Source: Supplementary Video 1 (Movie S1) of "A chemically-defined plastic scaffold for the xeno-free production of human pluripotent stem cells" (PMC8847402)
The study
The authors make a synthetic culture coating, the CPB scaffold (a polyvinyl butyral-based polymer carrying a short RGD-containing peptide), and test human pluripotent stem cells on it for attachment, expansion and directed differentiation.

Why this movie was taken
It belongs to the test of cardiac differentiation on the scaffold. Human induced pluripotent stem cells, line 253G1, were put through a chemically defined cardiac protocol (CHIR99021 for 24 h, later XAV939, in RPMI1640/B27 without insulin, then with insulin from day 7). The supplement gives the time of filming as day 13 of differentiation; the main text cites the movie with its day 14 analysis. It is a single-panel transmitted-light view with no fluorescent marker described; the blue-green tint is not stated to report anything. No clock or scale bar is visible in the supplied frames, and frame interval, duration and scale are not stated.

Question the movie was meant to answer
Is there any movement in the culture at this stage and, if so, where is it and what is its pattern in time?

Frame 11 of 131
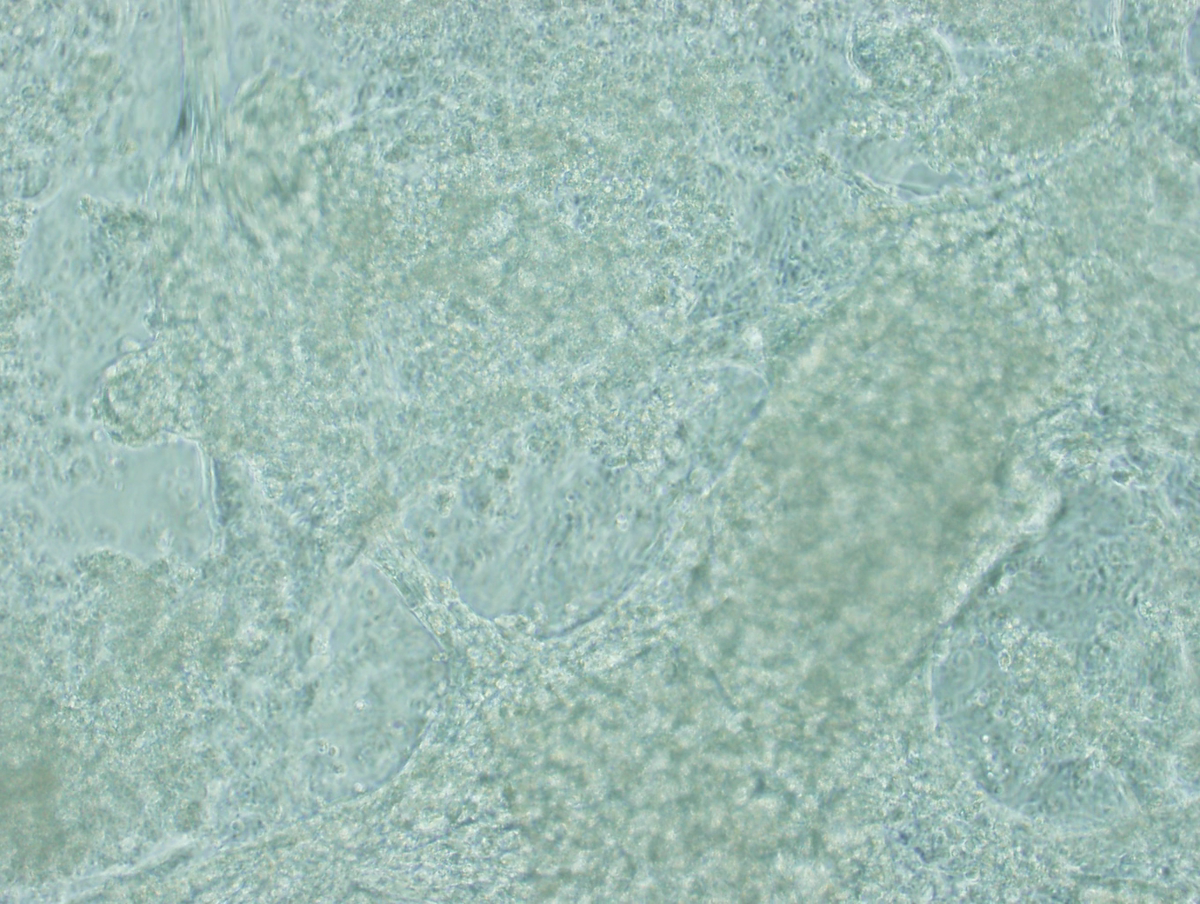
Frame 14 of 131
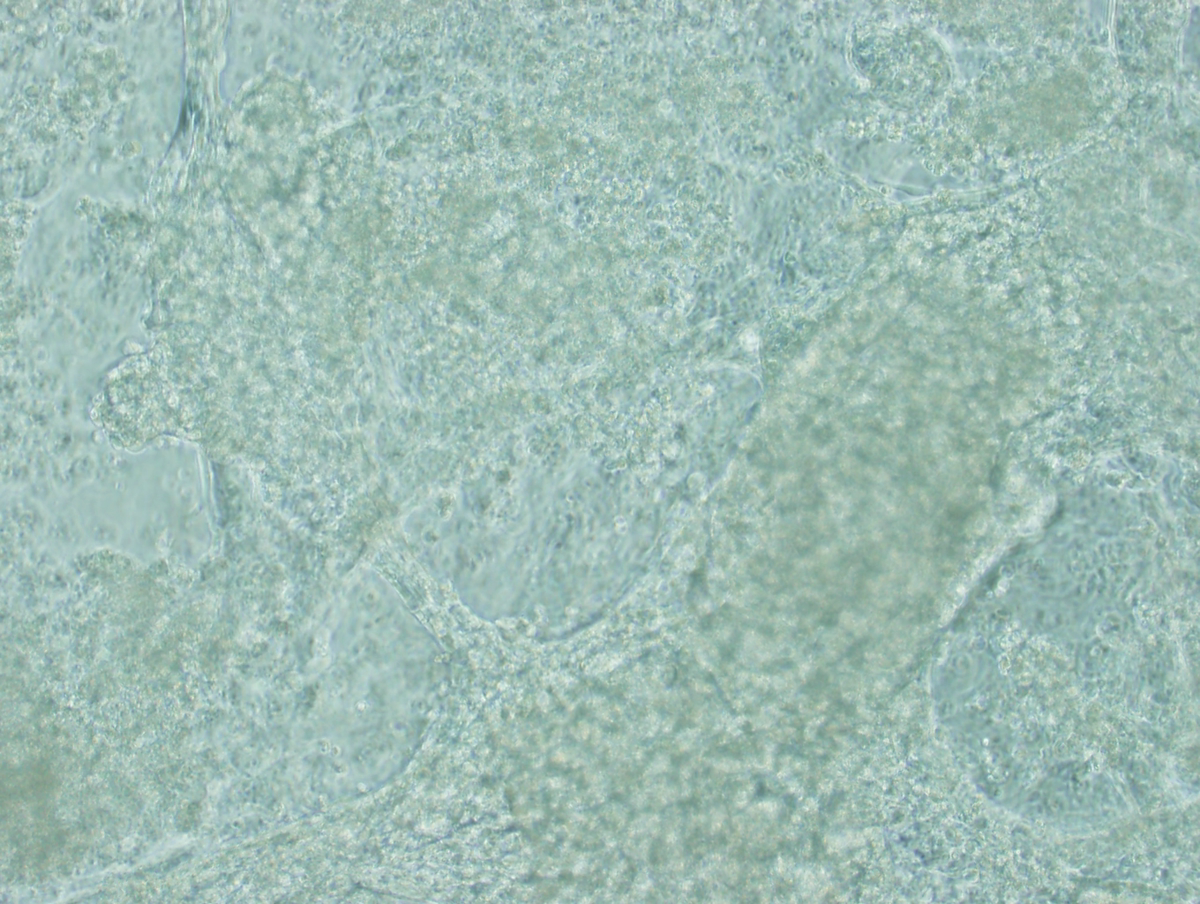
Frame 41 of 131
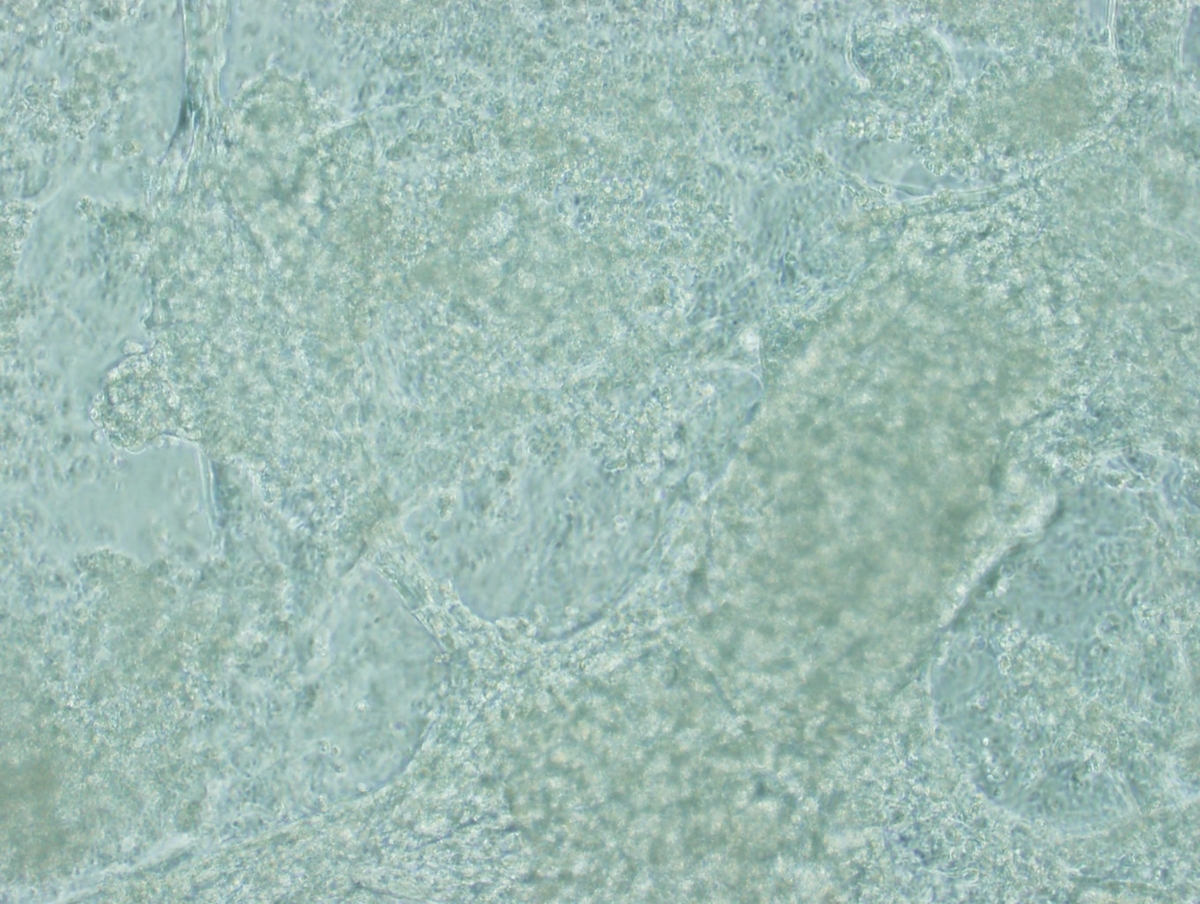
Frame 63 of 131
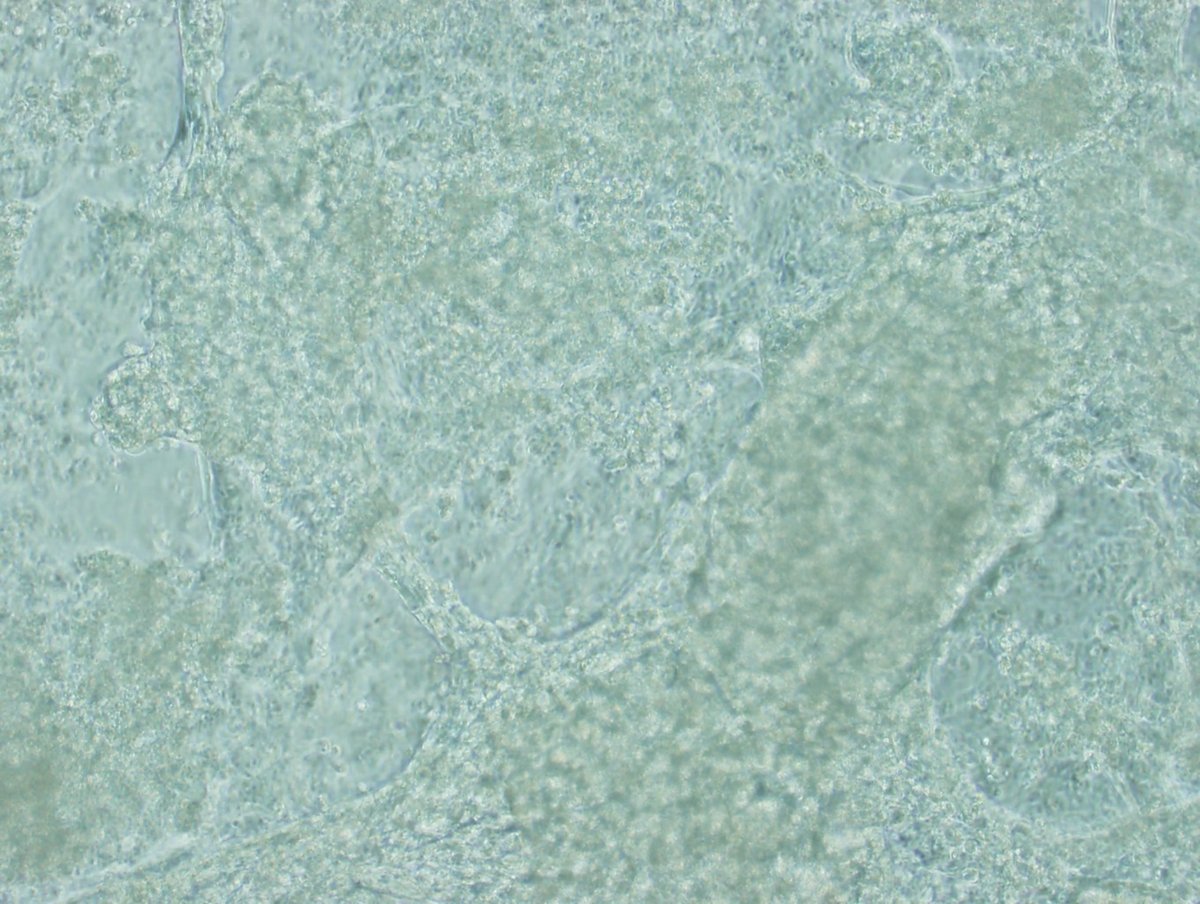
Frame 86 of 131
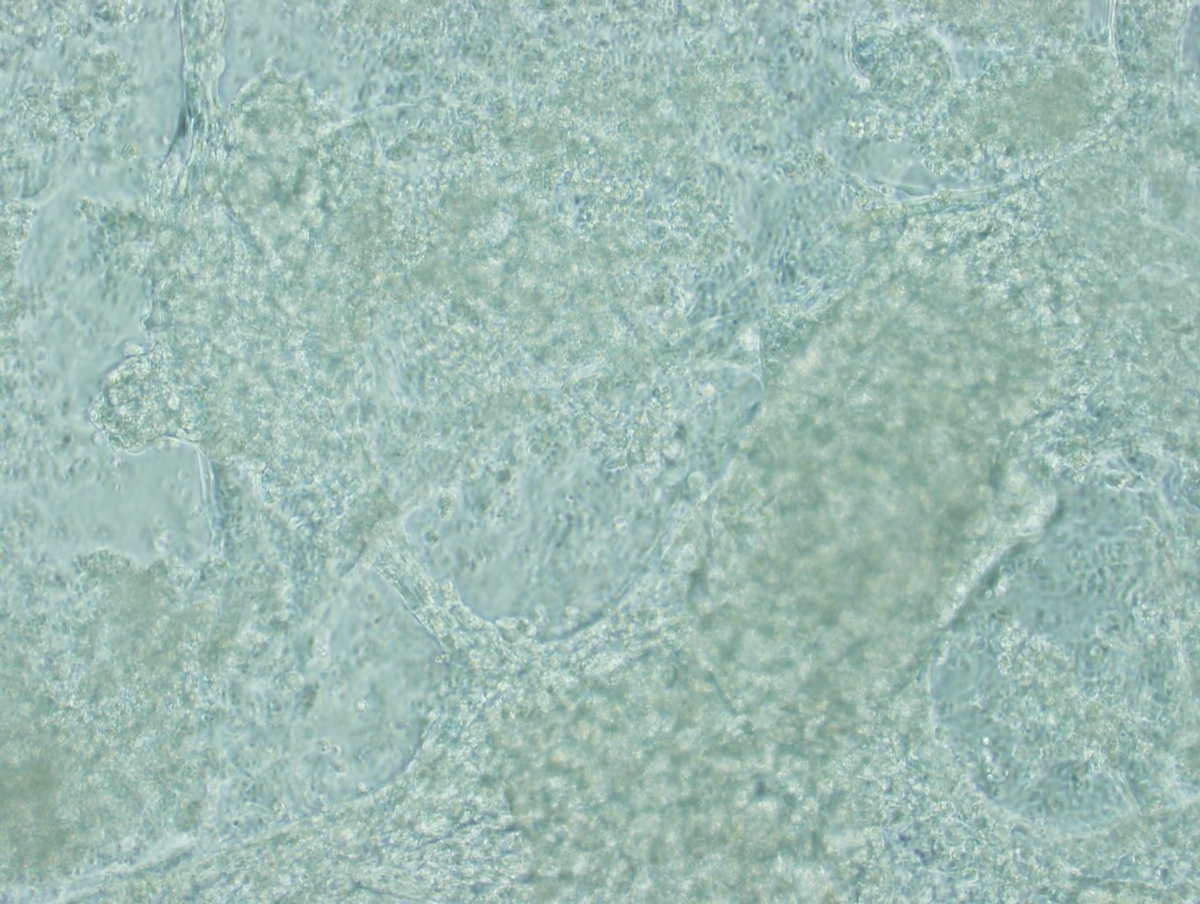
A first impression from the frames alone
Two regions pull out of step, so early-shortening tissue is stretched later in the same beat. Seen: in each of the nine beats the mass and corner shorten first, the cord is drawn slightly inward, and one to two frames later the cord is pulled strongly outward while the mass relaxes. The corner thus shortens and is then stretched within one beat. Established: in hearts with delayed activation, early-contracting muscle is stretched by late-contracting muscle, which wastes work. Inference: this dish may hold a small version of such mechanical dyssynchrony, from slow conduction along a narrow path, slower-contracting cells beyond the cord, or a second pacemaker locked to the first. The source of the late pull lies outside the view.

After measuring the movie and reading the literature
Early-contracting heart tissue is stretched moments later
In one dish of beating human stem-cell-derived heart tissue, a patch draws together by about 2 percent and, one to three video frames later in the same beat, is pulled to about 2 to 3 percent longer than its resting length as a cord at the edge of view is hauled away.

The cause of what follows could not be tested: there is no voltage or calcium signal, no wider view, and no second movie. What is seen is a pattern of motion in nine beats of one culture.

The film was made to show that heart muscle grown on a new plastic coating beats. It does more. In nine of nine beats the thick mass on the right moves 7-8 pixels and shortens internally by 1-1.5 %, while the mound on the left draws together and the cord at upper left slides inward. About 1.6 frames after the mass began, the cord is hauled outward by 20 pixels, and the mass is mostly relaxed by its peak.

The key test is whether one piece of tissue shortens and is then stretched beyond rest, not merely returned to it. A landmark pair in the mound goes to about -2 %, then +3 %, against noise of 0.05 %, with three window sizes; two control pairs do not show this order. A separate fit to twenty points gives -2 % then +2.3 % along the cord axis, with about 1 % narrowing across. Late stretch is present in nine of nine beats; early shortening is clear in eight, and barely sampled in the fourth.

Several measurements narrow the first reader's account. The mass does not lead the mound: they begin in the same frame in seven of nine beats. The mass core is hardly stretched, and within the mound the stretch runs along the cord axis only; one mound pair merely shortens late, so not all late force need come from outside the view. Many early frames are blurred, so part of the early shortening may be tilt. Once in nine, before the first beat, the mound side twitches without the mass, which is too few to show a second pacemaker.

The dyssynchrony analogy is fair as mechanics: early shortening and rebound stretch are described for early-activated heart wall (PMC10716988). Delayed activation and wasted work are not shown. Similar cells on rigid plastic or glass shorten and stretch one another even with near-uniform voltage (PMC9299844), and contraction can start at several sites while excitation travels one way (PMC7511828). Different twitch durations would explain the film as well as slow conduction.

The source paper says only that the cells beat; Figure 8 shows stills and gene expression. The Figure S9 picture could not be opened. This is a real, repeated, but unsurprising case of known mechanical heterogeneity.

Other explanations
(a) Slow conduction through a narrow bridge, about 25%. For: fixed order 9/9 and an onset lag; rank correlation of template-fitted lag with preceding interval -0.79 (p=0.02, n=8). Against: Pearson -0.47 (p=0.23); lag differences are tenths of a frame and the two lag estimates disagree between beats. Not relied on.
(b) Second pacemaker, about 10%. For: one mound-side twitch without the mass, frames 7-9. Against: 1 of 9 beats; order kept in the other eight, including after the 19-frame pause.
(c) Passive recoil of one contraction, about 5%. Against: outward pull (20 px) exceeds the mass displacement (7-8 px), overshoots rest length and increases towards the top edge.
(d) Early shortening partly passive slackening, or out-of-plane tilt, about 15-20%. For: 2D projection only; sharpness drops in early frames. Against: area falls about 2 % in step, across 20 points, though tilt could do the same. Would alter 'shortens', not the late stretch.
(e) Imaging artefact (stage jump, splice, focus), under 2%. Against: direction differs by region, no splice, two tracking methods, three window sizes, controls 2/9 and 2-3/9, late stretch visible in mostly sharp frames.

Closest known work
PMC9299844 (opened, passages), nearest: hiPSC-CM monolayers on rigid glass or plastic show multiphasic regional motion repeating beat to beat despite similar action potentials; in their model strong cells shorten, stretch neighbours, and are stretched in turn. Same: cell type, rigid 2D surface, shortening and elongation within a beat. Differs: small grid squares in replated monolayers with voltage recorded; here patches hundreds of pixels wide in an undissociated culture joined by a cord.
PMC7511828 (opened, passages): contraction starts at multiple sites while excitation propagates one way; authors suggest the central region may be passively stretched. Differs: cell sheets on electrodes; no measured shorten-then-stretch segment in what I read.
PMC10716988 (opened, passages): early-activated heart wall shortens early, then has systolic rebound stretch. Same sequence at organ scale, with electrical delay known; here it is not.
PMC5940117 (opened, passages): net-shaped versus sheet-shaped hPSC-CM cultures differ in motion amplitude and speed; no within-beat stretch in the passages read.
LEFT AS NEW: only the setting, a millimetre-free (unscaled) large-patch-and-cord example in one differentiation dish.

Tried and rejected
Divergence and principal-strain maps from optical flow: edge artefacts where the moving cord meets still background; replaced by landmark distances and a 20-point fit. cordTop and cordBase segments: match correlation 0.3-0.5, not used for strain. Lag against preceding interval as a test of slow conduction: rank correlation significant, linear not, estimate method-dependent; rejected. Blended, repeated or reordered frames near 7-11: frame 9 is not a blend of 7 and 11; dropped frames cannot be excluded. My first draft said the mass led the mound; a check shows simultaneous onset in 7/9, so dropped.

